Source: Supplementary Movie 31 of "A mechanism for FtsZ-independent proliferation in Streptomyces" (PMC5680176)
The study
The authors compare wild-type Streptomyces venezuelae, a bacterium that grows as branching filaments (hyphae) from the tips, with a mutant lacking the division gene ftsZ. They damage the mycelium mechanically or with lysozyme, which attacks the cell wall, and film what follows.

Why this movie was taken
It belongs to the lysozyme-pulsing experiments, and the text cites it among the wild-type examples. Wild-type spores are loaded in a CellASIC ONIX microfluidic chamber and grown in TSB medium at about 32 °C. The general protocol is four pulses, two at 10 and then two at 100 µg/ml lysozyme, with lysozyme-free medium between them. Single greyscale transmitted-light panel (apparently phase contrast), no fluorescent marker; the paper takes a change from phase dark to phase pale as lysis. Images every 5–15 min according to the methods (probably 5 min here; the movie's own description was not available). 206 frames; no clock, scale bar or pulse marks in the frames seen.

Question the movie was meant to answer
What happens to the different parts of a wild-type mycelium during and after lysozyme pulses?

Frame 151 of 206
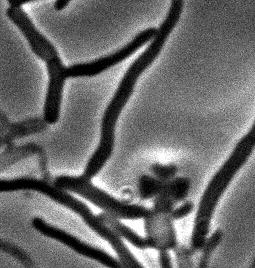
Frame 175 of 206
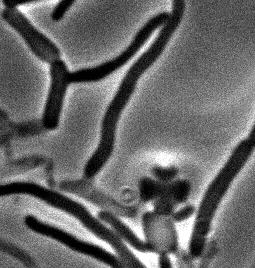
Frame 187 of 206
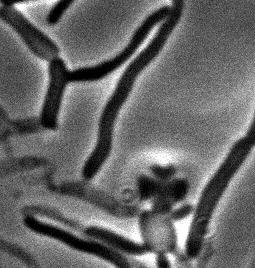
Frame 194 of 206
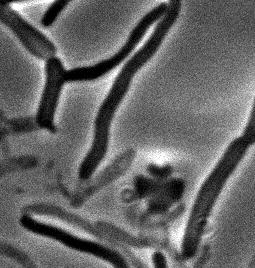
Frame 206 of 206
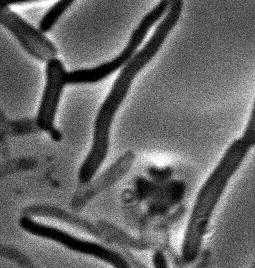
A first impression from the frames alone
A surviving compartment makes a new pole at the border with a dead compartment. Seen: the limb has ended in a rounded dark face since its stem paled at 136. A small dark point appears at the corner of that face from about 190, and by 206 it is a thin dark branch. The dead stem lies on the other side of the corner. Known: Streptomyces branches need a new DivIVA-marked pole, and membrane curvature can influence where DivIVA gathers. Inference: a partition that has become a free, bulging end may be turned into a growth pole, so that damage creates new growth sites. The delay of more than 50 frames after the burst, and the corner being the outer side of an old fold, leave ordinary branching at a bend as a strong rival. This is a single case.

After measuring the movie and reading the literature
New branch grows beside a burst compartment
After one compartment of a filamentous bacterium bursts, its surviving neighbour slowly sprouts a thin branch from the corner next to the shared wall, a kind of regrowth the source paper already shows in another filament.

The test that would decide the interpretation is missing: branching at exposed ends was not compared with undamaged cross-walls and bends, because undamaged cross-walls cannot be seen here and there is no DivIVA or wall marker. What follows is a confirmed observation with an untested cause.

When the stem of the second hypha lyses at frames 134-136, the neighbouring limb stays dark with a blunt end. About 50 frames later it sprouts. Registered on the limb, the front at the outer corner accelerates at 185-188 and reaches 17 px by 206, at 0.70 px per frame, while the side walls barely move. Slow creep before 183 is within residual drift. The outgrowth is about half the limb's width, narrow at its base and fully phase dark. One branch before damage grew at about 8.9 px per frame, so this is slow, late growth.

The hypha had folded here by frame 83, before the burst, and the branch leaves the convex corner of that fold beside the dead stem, not the middle of the partition. Branches are reported to prefer the outer side of curved hyphae. This event alone cannot separate 'exposed end' from 'old bend'.

Elsewhere, 5 of 11 exposed ends that I scored by eye grew: this one, two in Movie 29, one in Movie 28 and one in Movie 27. Lags in those movies were about 3-13 frames, much shorter than here, which counts against a direct response to the burst in this movie. Six of 11 stayed quiet: three here, one in Movie 28, one in Movie 30 and one in Movie 14. Only two events, here and in Movie 29, take the corner form. The ends differ in type, exposure and time watched, so this is not a rate. Later lysozyme pulses may explain the delay, but they are not marked.

The paper already shows the essential biology. Fig. 3b marks regrowth at a cross-wall-bounded end beside a lysed segment. The text reports regrowth from poles and new branches with DivIVA at their tips, and Supplementary Fig. 7c,d shows wild-type fragments sprouting near their ends. This event, its corner position and its lag are not described.

Verdict: a real but ordinary regrowth event. That it is a new pole is inferred from shape. That the neighbour's death chose the site is possible and unproven.

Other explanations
1) Ordinary branching on the outer side of a bend that coincides with the border, about 0.5. For: the fold existed from about frame 83, some 50 frames before the burst; outgrowth at its convex corner, as in the Movie 29 corner branch (2 of 2 corner branches on the convex side); PMC3297577 cites a preference for the outer side of curved hyphae; the lag here is about 50 frames against about 3-13 in Movies 27-29, which counts against a direct response to the burst. Against: no branch was seen there in the sampled frames between folding and death, and 3 of the 5 growing ends grow straight into the dead segment rather than from a bend. The rivals can both be true. 2) The long lag reflects inhibition by later lysozyme pulses and then recovery, about 0.6 as the reason for the delay; slow growth agrees, untestable without pulse marks. 3) Wall-less bleb, about 0.05: thin, dark, steady, narrow base argue against; not tested with a marker. 4) Debris, drift or focus, about 0.01.

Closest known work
Nearest: PMC5680176, the source paper (opened): same kind of regrowth at a cross-wall-bounded end beside lysis (Fig. 3b), with DivIVA at regrowth sites in fragments. Left as new: only this undescribed example, its corner position and its long lag. PMC3297577 (opened, passages): DivIVA tip-focus splitting sets branch sites, and branches are reported to prefer the outer side of curved hyphae; same geometry, undamaged hyphae. Abstract only, not opened: PMC10117723 (colony-level regrowth into phage lysis zones), PMC4990651 and PMC8748795 (compartments and cross-walls).

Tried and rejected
Drift, focus, debris and bleb. The burst of the spore region at 189-190 as trigger: the front was already accelerating at 185-188. A chance estimate was made and discarded: skeleton within 14 px of exposed ends is about 5-8% of the total, but the marker for the limb end was misplaced by about 15 px, some dead pieces were included and there is one event. Three searches on growth in or beside dead compartments and on branches near cross-walls found no direct prior study beyond the source paper; they match only titles and abstracts of open papers, so this absence is weak.

